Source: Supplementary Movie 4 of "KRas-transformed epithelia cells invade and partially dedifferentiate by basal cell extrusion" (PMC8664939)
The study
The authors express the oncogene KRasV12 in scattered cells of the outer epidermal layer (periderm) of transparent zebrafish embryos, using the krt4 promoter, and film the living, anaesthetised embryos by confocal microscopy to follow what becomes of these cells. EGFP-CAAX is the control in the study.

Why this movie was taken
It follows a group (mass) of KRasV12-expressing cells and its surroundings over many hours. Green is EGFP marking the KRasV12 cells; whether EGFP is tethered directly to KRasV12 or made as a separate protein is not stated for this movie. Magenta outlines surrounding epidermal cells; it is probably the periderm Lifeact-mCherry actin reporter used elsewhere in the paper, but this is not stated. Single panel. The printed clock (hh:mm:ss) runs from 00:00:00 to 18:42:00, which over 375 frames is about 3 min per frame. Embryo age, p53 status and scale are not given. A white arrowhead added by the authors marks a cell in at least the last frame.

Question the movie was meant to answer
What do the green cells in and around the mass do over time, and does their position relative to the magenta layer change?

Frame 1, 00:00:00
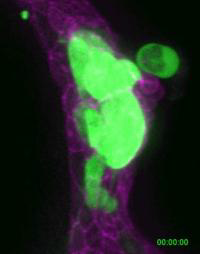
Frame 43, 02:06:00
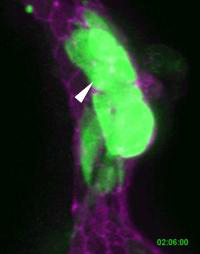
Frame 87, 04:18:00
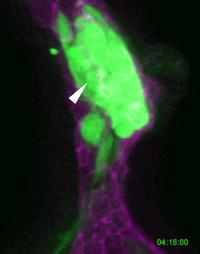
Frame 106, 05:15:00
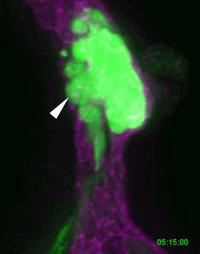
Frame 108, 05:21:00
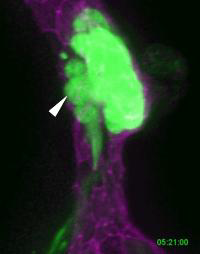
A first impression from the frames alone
A small EGFP body waits, then travels along the whole free flank and disappears at the KRasV12 strand. Seen: a small bright EGFP body stays near the upper end until about 02:39. From about 03:12 it appears at successively lower positions along the free flank (04:18, 06:24, 08:00, 11:12, 13:12), meets the strand at about 13:51, and is no longer distinct at 14:21. Its total path is many times its own diameter. The notes treat it as local debris at separate times and never link these sightings. It starts to move at about the time the mass reorganises, and for long periods it moves opposite to the upward slide of the flanking epidermis. Inference: it could be a cytoplast or cell fragment, cargo inside an unlabelled phagocyte, or debris dragged on the surface and then taken up by KRasV12 cells. Whether it is one object throughout is inferred from contact-sheet sampling.

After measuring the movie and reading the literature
Drifting green fragment: real journey, no proven uptake
One small green fragment, most likely cell debris, can be followed for about 13.5 hours as it slides down the edge of a zebrafish embryo's tissue beside cancer-gene-expressing cells, but the movie does not show that those cells swallow it.

What cannot be tested comes first. The movie has no depth information, nuclear marker, viability marker or phagocyte label. It can show where a green fragment goes, but not what it is, what moves it, or whether a cell swallows it. Everything below rests on one fragment in one embryo.

In this movie KRasV12 cells, labelled with free EGFP, leave a mass that the authors call internalised. The first reader suspected that several sightings of a tiny green body were one object. That is very probably right. The body was followed from frame 1 to about 275 without a step larger than 6.2 pixels; a separate method found it in 234 of 262 usable frames up to frame 270. Where it touches larger cells, identity rests on position and eye. It travels about 18 of its own diameters. The microscope did not drift.

The journey is stop-and-go: nearly three hours of rest, four downward episodes, pauses and two short reversals. In all six downward intervals measured it outran the nearby epidermis, by 40 pixels to 7 in the first, and it passes cell borders that hardly move. Yet its steps partly follow local tissue flow (r=0.73 across, 0.45 along), so neither simple attachment nor independent movement is established.

The ending is weaker than claimed. The body touches the strand at about frames 275-279, blurs, stands out again at 285-286, and is lost at 287-288. One frame later smeared debris appears below the marked cells, and a bright body stays there to the end. That later body is larger (68 against 46 pixels), and I cannot link the two. Uptake is possible but not shown.

My best account, by inference, is debris from a shed or dead cell carried passively. Loose green material is common here, and Movie 7 shows one dying cell breaking into such pieces. Transport within a phagocyte is less likely, because the body stays bright while the authors report rapid EGFP loss after engulfment. Pushing by unlabelled cells is open; the nearest opened study outside this paper shows epithelial arms doing so in early embryos (PMC13522565).

None of four other movies opened shows a comparable slide. The parts of the source paper I read do not mention the body; Figures 2 and 4 were not opened. What is new is only this one tracked path, and its value is cautionary.

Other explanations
1) Cargo inside, or pushed by, an unlabelled phagocyte or epithelial cell, ~20%. For: stop-go travel relative to visible tissue; epithelial arms push apoptotic targets in early zebrafish embryos (PMC13522565). Against: green kept for ~13.5 h although the authors report rapid EGFP loss after engulfment; no carrier visible. Note that in Movie 7 a few small green pieces are still visible at 127.5 min, so quenching of pieces is not universal. Pushing from outside needs no quenching. Untested.
2) Living cytoplast moving by itself, ~5%. Against: compact shape, no lasting protrusion seen, long parked periods. Untested.
3) Several fragments mistaken for one, ~4%. Against: no jump above 6.2 px; for: two contacts bridged by eye.
4) Stage drift or splice artefact, ~1%. Against: fixed external reference.
End of the path, judged separately: (a) sticks to, or is projected onto, the strand and loses contrast, ~50%; (b) detaches and becomes, or joins, the debris below the marked pair, ~25%: for, timing; against, no continuous track, the later body is larger (median area 68 against 46 px), and other debris was there at f278; (c) true uptake by KRasV12 cells, ~25%: for, contact then loss in 1 of 1 body; against, re-emergence at f285-286 and no z-stack.

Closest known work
Nearest, opened: PMC8664939 (source). Same: dying KRasV12 cells break into EGFP+ pieces, some engulfed by EGFP-negative cells (SFig 2a, Movie 7). Differs: no long-lived travelling fragment and no uptake by KRasV12 cells described in what I read.
PMC13522565 (opened as passages). Same: passive dead targets are moved across a zebrafish epithelium and cleared by epithelial cells. Differs: early embryo, basal side, no oncogene, carriers imaged.
PMC9618776 (opened by search words only): same subject's follow-up on invading KRasV12 cells; one passage returned, nothing on fragments.
PMC10110399 (not opened, abstract only): Langerhans cells engulf axon debris in adult zebrafish skin.
Left as new: only the tracked path of one fragment (1 of 1) over ~13.5 h in this movie.

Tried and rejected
Stage drift: rejected by a static body. Different fragments: rejected as likely, by tracking. Step-by-step co-movement with the marked migrating cell: both descend about 50 px in f100-175, but step correlations are weak (r -0.18 to 0.37, n 6-70) and the marked-cell edge track is noisy. Co-movement with the upper cluster: r at most 0.36, segmentation unstable. Distance from body to tissue: the measure saturated at its 7 px mask and is not used. Flow near the dense green mass is rough because the green is saturated. As a check that motion is detectable, patch matching recovered the known upward slide (one patch on the right, about -55 px by f275), though such sums accumulate error. One script failed and was rerun. Seven literature searches found no closer case than those named.

